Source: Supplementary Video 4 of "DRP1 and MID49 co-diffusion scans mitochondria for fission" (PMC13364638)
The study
The authors tag DRP1, a large GTPase needed for mitochondrial division, at its own gene in human U2OS cells and use live super-resolution (structured illumination) microscopy to follow DRP1 particles at mitochondria under steady-state conditions.

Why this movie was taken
It is part of the basic description of DRP1 behaviour in untreated cells, recorded in 3D. Mitochondria are magenta (MitoTracker). Grey spheres mark detected HALO–DRP1 particles; they are software markers, so their size is not particle size. Coloured lines are particle tracks, colour-coded by time (violet/blue early, red late); tracks from the whole recording are already drawn in the first frame. Single rendered 3D view from nine z-planes, 0.126 µm apart. Scale bar 0.5 µm. Timing is uncertain: the caption gives 4.47 s per frame, but the printed clock runs from 0 to 20 s over 21 frames.

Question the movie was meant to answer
Where are DRP1 particles relative to the mitochondria over time, and do their positions change along or across the mitochondrial axis?

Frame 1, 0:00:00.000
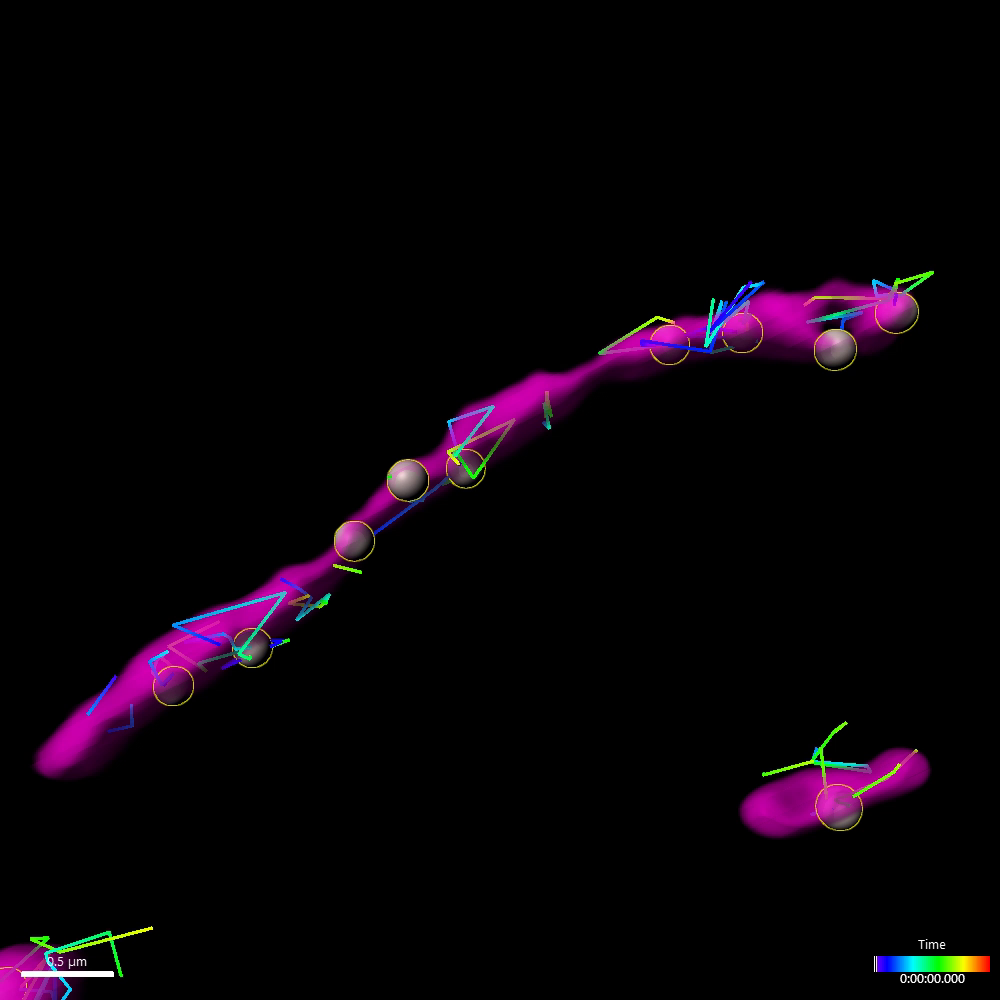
DRP1 is a cytosolic GTPase that adaptors such as MFF and MiD49/51 recruit to the mitochondrial outer membrane. There it assembles into oligomers, and in established models these can wrap the tubule and use GTP hydrolysis to constrict it, often where ER and actin have already narrowed it. Other work shows that many DRP1 assemblies never lead to division, so a particle on a mitochondrion is not in itself a fission event. Tagging the endogenous gene avoids overexpression, which could distort assembly. The recording asks whether these particles stay put, slide along the tubule or move around it.

At the start, one continuous mitochondrion about 5 µm long carries roughly nine detected particles, and a short neighbour carries one. DRP1 is thus already distributed at several sites in an untreated cell. Most particles lie at the organelle's edge or partly buried in its signal, as expected for outer-membrane assemblies around a MitoTracker-stained interior. Two sit along a slender stretch, but others occupy wide regions, and the thinnest neck, farther along, has no marker, so DRP1 position and narrowing do not match one to one. The precomputed tracks mostly hug the mitochondria, with steps both along and across the axis, though some may reflect linking errors or axial uncertainty.

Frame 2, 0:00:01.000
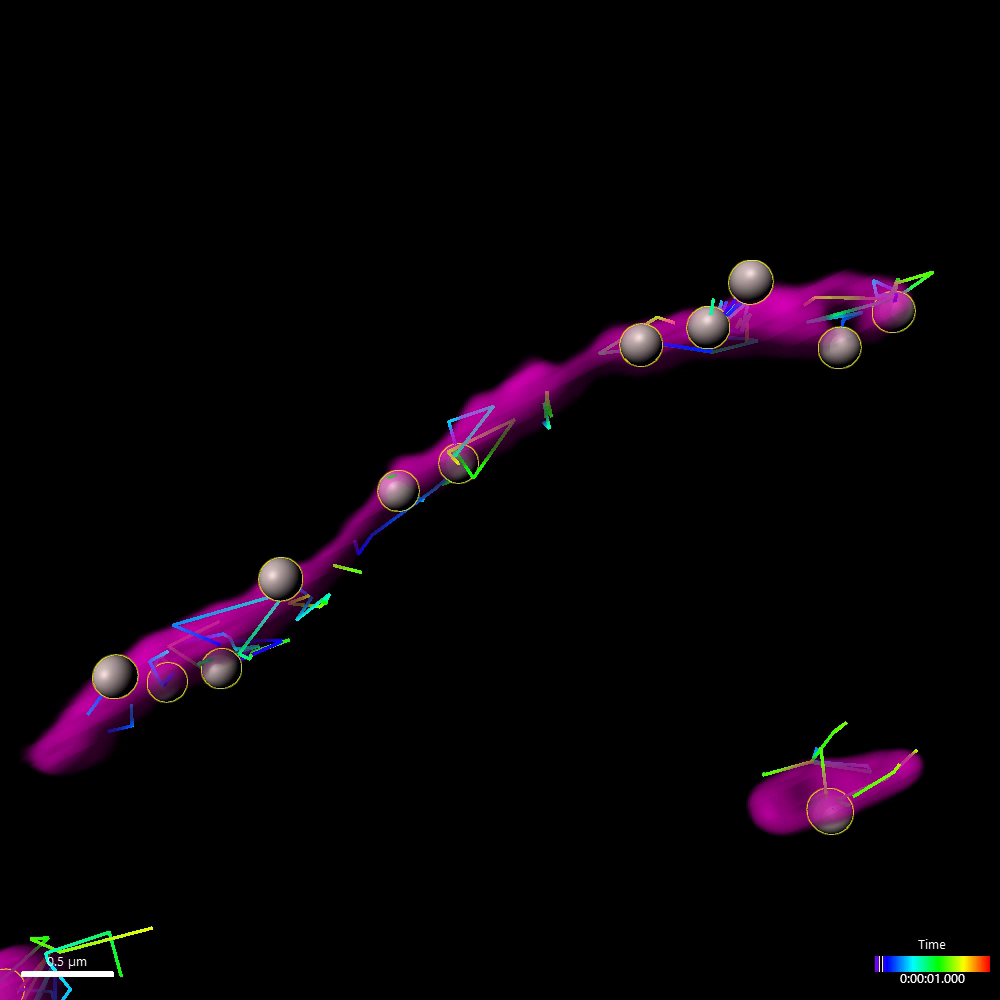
DRP1's surface population is changing within a single time step: some assemblies hold their site, while others shift or appear. Two particles near the far end and two others elsewhere on the long mitochondrion move 0.05 µm or less, about as much as the organelle itself, suggesting that they remain anchored. Two others step 0.15–0.2 µm, mainly along the axis. Between these groups, one particle is replaced by two nearby, one of them at the outer edge, so which is the original is ambiguous.

New markers also appear on the edge of the wide near end, raising the count from nine to eleven. They probably reflect cytosolic recruitment or growth past the detection threshold. The lower particle on the slender stretch loses its marker, but its track resumes close by, favouring a missed detection over disassembly.

That stretch stays continuous, and the unmarked neck looks slightly wider, so neither site has divided. Narrowing here may be reversible.

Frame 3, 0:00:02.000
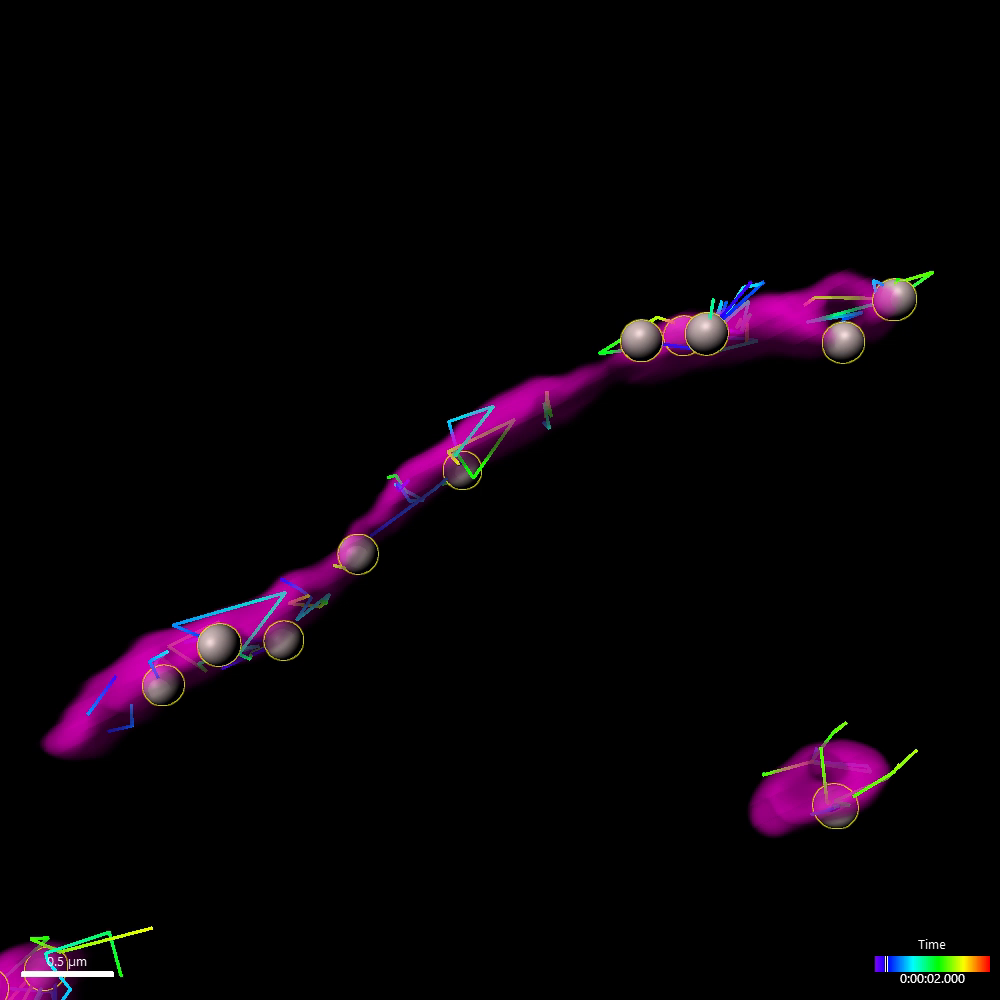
Some DRP1 assemblies hold their site while the mitochondrion around them deforms, which suggests attachment to local outer membrane. Six markers on the long mitochondrion shift by no more than about 0.07 µm. The short mitochondrion draws in one end and broadens, yet its particle moves only about 0.04 µm.

The particle on the slender stretch is detected again close to its first position, supporting a missed detection rather than disassembly. Its upper neighbour disappears, but a local track continues, so it too may have been missed. Near the wide end, a track links one particle to a site about 0.37 µm along the axis; because another marker appears close to the starting point, exchange or mislinking could explain this jump. The outer-edge particle is lost as another appears about 0.4 µm away, both along and across the axis; that is far enough for loss and separate recruitment to be as likely as movement.

The neck thins again without a marker directly on it; the nearest is about 0.2 µm away. No division is visible, consistent with fluctuating width.

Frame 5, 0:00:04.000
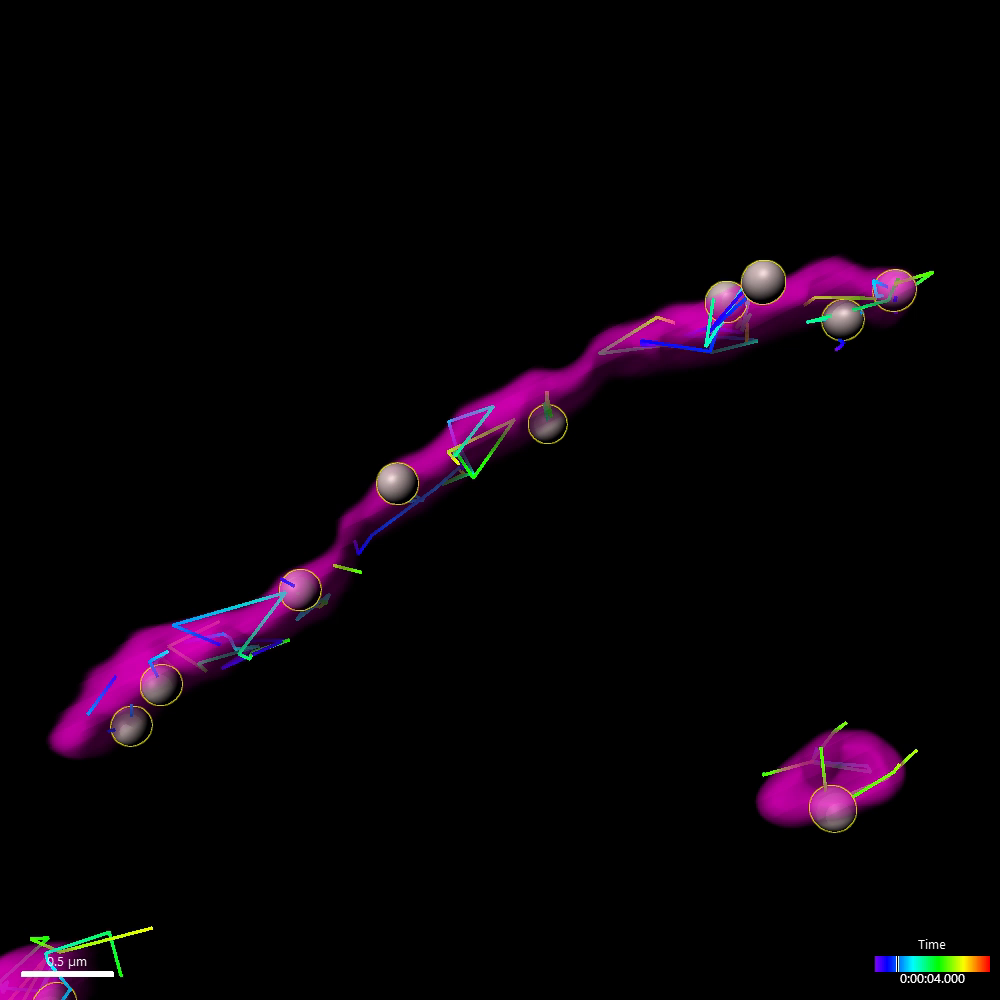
DRP1 is redistributing along the mitochondrion and toward its opposite edge, while some assemblies keep their sites. Three assemblies clustered beside the far neck give way to one at the lower side, then to two on the upper edge. A track links the lower position to one of these, about 0.5 µm away and oblique, at least as far along the axis as across it. An assembly could spiral around the tubule in this way, but losing one while another forms, or a linking error, would look the same.

The far-end particle stays within about 0.05 µm of its site. The short mitochondrion's particle vanishes briefly, then returns within 0.03 µm of its earlier position, which fits a missed detection or a site that DRP1 reoccupies.

The slender stretch loses its marker yet stays narrow, with one persisting just beside it. The far neck also remains unmarked and continuous; a new particle lies about 0.4 µm away. Narrow membrane therefore persists without detected DRP1 directly on it, though subthreshold oligomers cannot be excluded.

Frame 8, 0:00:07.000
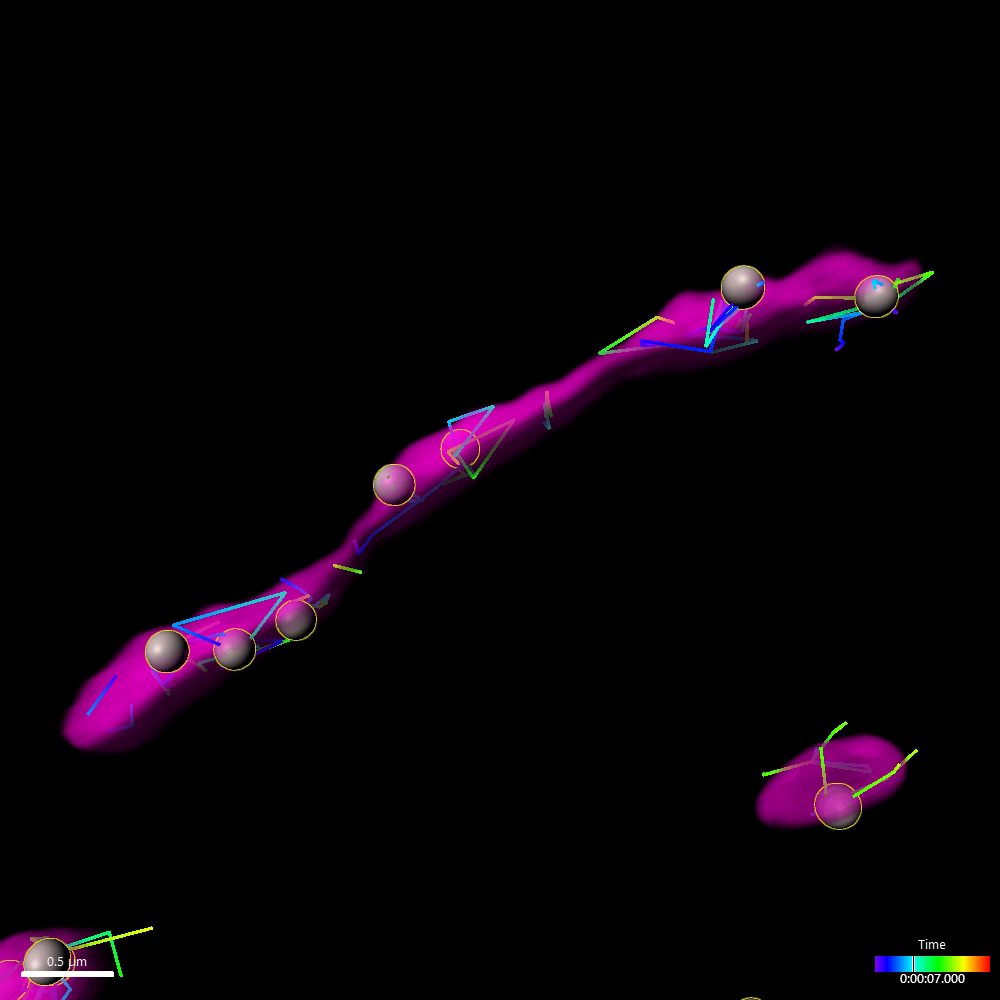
DRP1 keeps turning over on the outer membrane, and markers at several sites come and go faster than the tubule changes shape. The wide near end briefly carries five clustered markers, then loses most of them, leaving none at its tip; that suggests short-lived oligomers, or assemblies fluctuating around the detection threshold.

Near the far neck, two particles shift together about 0.3 µm across the axis to the lower edge and return, nearly keeping their spacing; only one is detected now. Local rolling of the tubule could carry both, though switching between sites or axial error remains possible. Elsewhere, a marker returns within 0.02 µm of its earlier site, while the short mitochondrion keeps its lower particle and transiently gains one opposite. The far-end pair becomes one marker of uncertain identity, weakening the case for stable anchoring there.

The slender stretch is still unmarked. The far neck stays continuous after its neighbouring marker disappears; the nearest is now about 0.8 µm away, so no division is visible.

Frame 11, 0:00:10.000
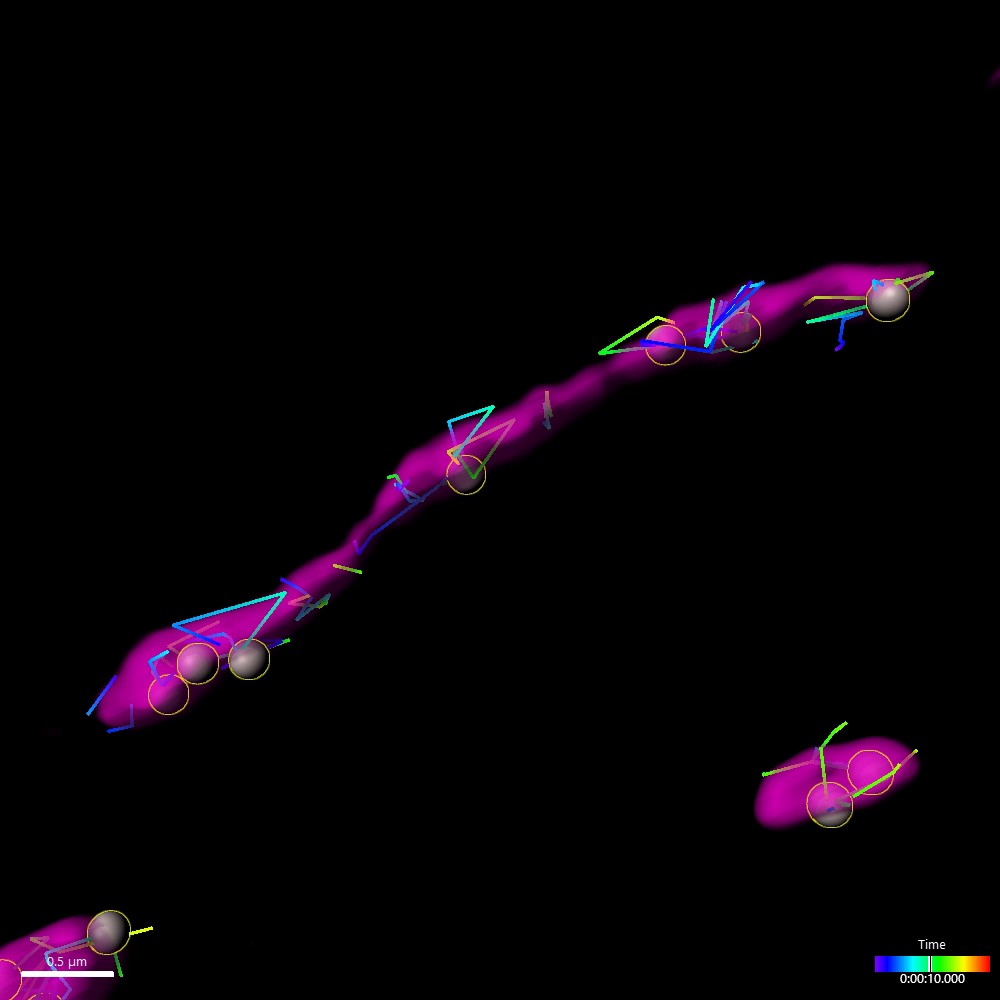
DRP1 keeps reoccupying a limited set of outer-membrane sites rather than travelling steadily along the tubule. Markers on the long mitochondrion rise from seven to twelve, then fall back to seven, probably because small assemblies turn over or fluctuate around the detection threshold. The far-end particle stays within about 0.1 µm, strengthening the case for anchoring there.

The short mitochondrion briefly looks almost divided: at clock 8 its matrix signal splits into two lobes with only a faint bridge and total signal falls by about half, then it is whole again one clock second later. A reversible inner-compartment constriction or part of the organelle leaving the imaged depth fits better than fission followed by fusion. Its two DRP1 sites, about 0.3 µm apart, are occupied alternately, then together, so that alternation was not simply one particle hopping.

Near the far neck, DRP1 again switches between the upper and lower edges, but both are briefly occupied at once, which makes rolling of the tubule alone a weaker explanation.

The slender stretch loses nearby markers, leaving the nearest about 0.8 µm away, yet stays continuous. The far neck dims but remains connected. The near tip draws in by 0.2 µm. No division is visible.

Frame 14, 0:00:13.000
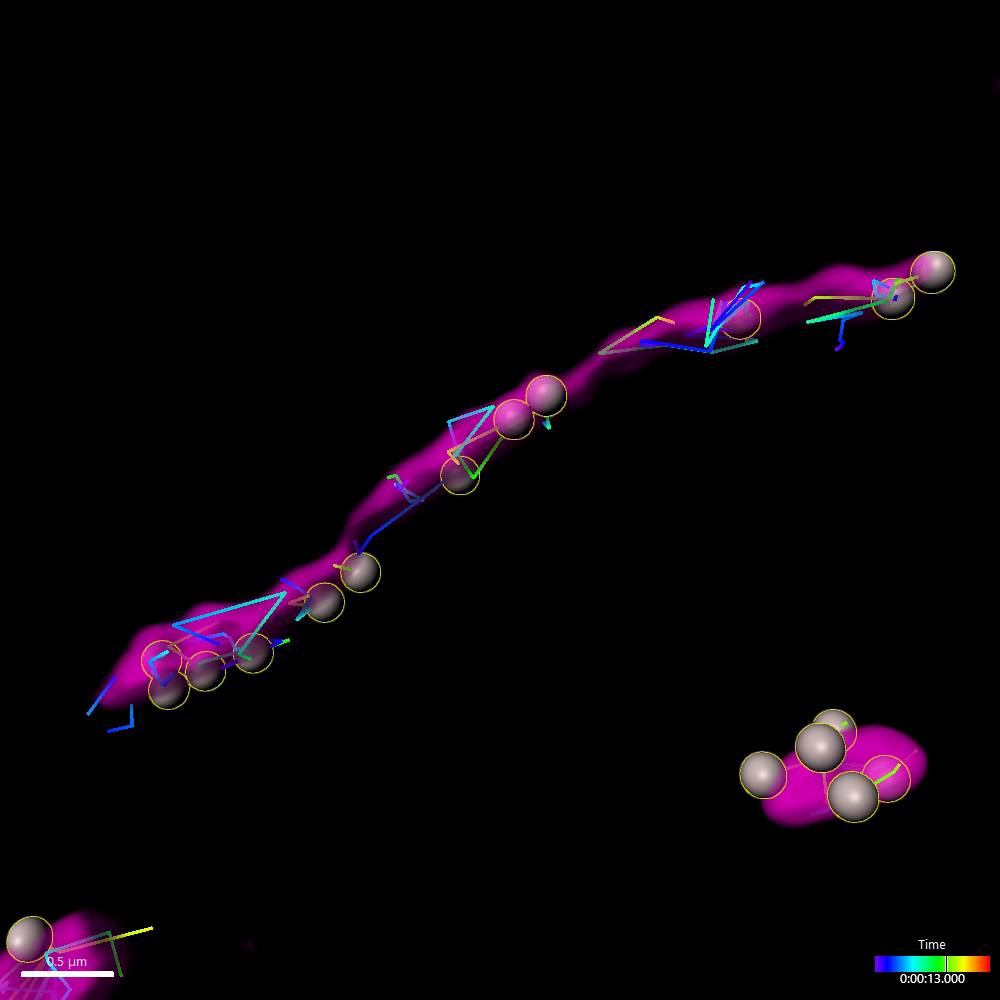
DRP1 reaches the far neck for the first time, yet the membrane there does not divide. A track links a particle about 0.35 µm along the axis onto the neck at clock 11; one clock second later the marker is gone and the narrow tubule is still continuous. The neck is therefore accessible to DRP1, but this brief visit did not complete fission, probably because too little assembled or stayed. Exchange of two particles could mimic the slide.

Elsewhere, assemblies keep or refill their sites. The one beyond the neck stays within about 0.1 µm throughout. On the near side of the slender stretch, a site that was empty at clock 10 refills within about 0.03 µm of where it had been at clock 9, and then holds for three detections. Another particle now sits beside that stretch, which remains intact.

The long mitochondrion again carries twelve markers, up from seven. The short one swings from two to three, one, then five, and a site at its edge empties and refills within about 0.02 µm. That favours reoccupation of preferred sites, perhaps adaptor-rich patches, although simultaneous rises on both organelles could partly reflect detection fluctuations.

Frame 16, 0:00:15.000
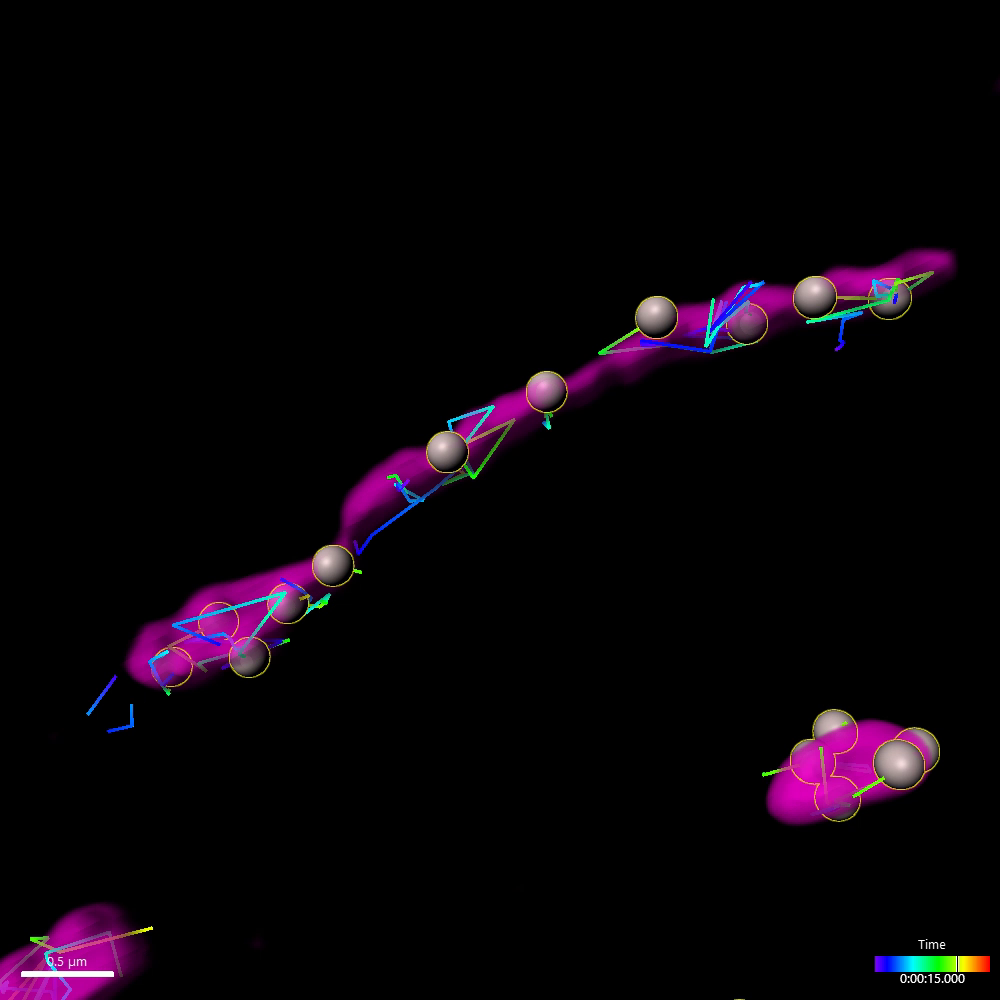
The mitochondrion remodels around the slender stretch without dividing. The wide near end draws in by about 0.25 µm and its broad part extends into that stretch, leaving a shorter, sharper neck. DRP1 now sits within about 0.15 µm of this neck after a linked step of similar length, though one missed detection leaves its identity uncertain. MitoTracker signal remains continuous.

DRP1 has also left the far neck. The visiting particle's track resumes about 0.37 µm away, toward the far end, so it may have moved on rather than disassembled. At the far end, a track runs about 0.65 µm along the axis past an assembly that reappears within 0.02 µm of its site, suggesting mobile and anchored DRP1 coexist, unless the tracker swapped the two. Mid-tubule, a linked 0.4 µm slide could instead be a 0.16 µm across-axis step by a nearer particle.

Counts fall and recover together on the long (12, 7, 11) and short (5, 3, 5) mitochondria, so earlier swings probably overstated real turnover.

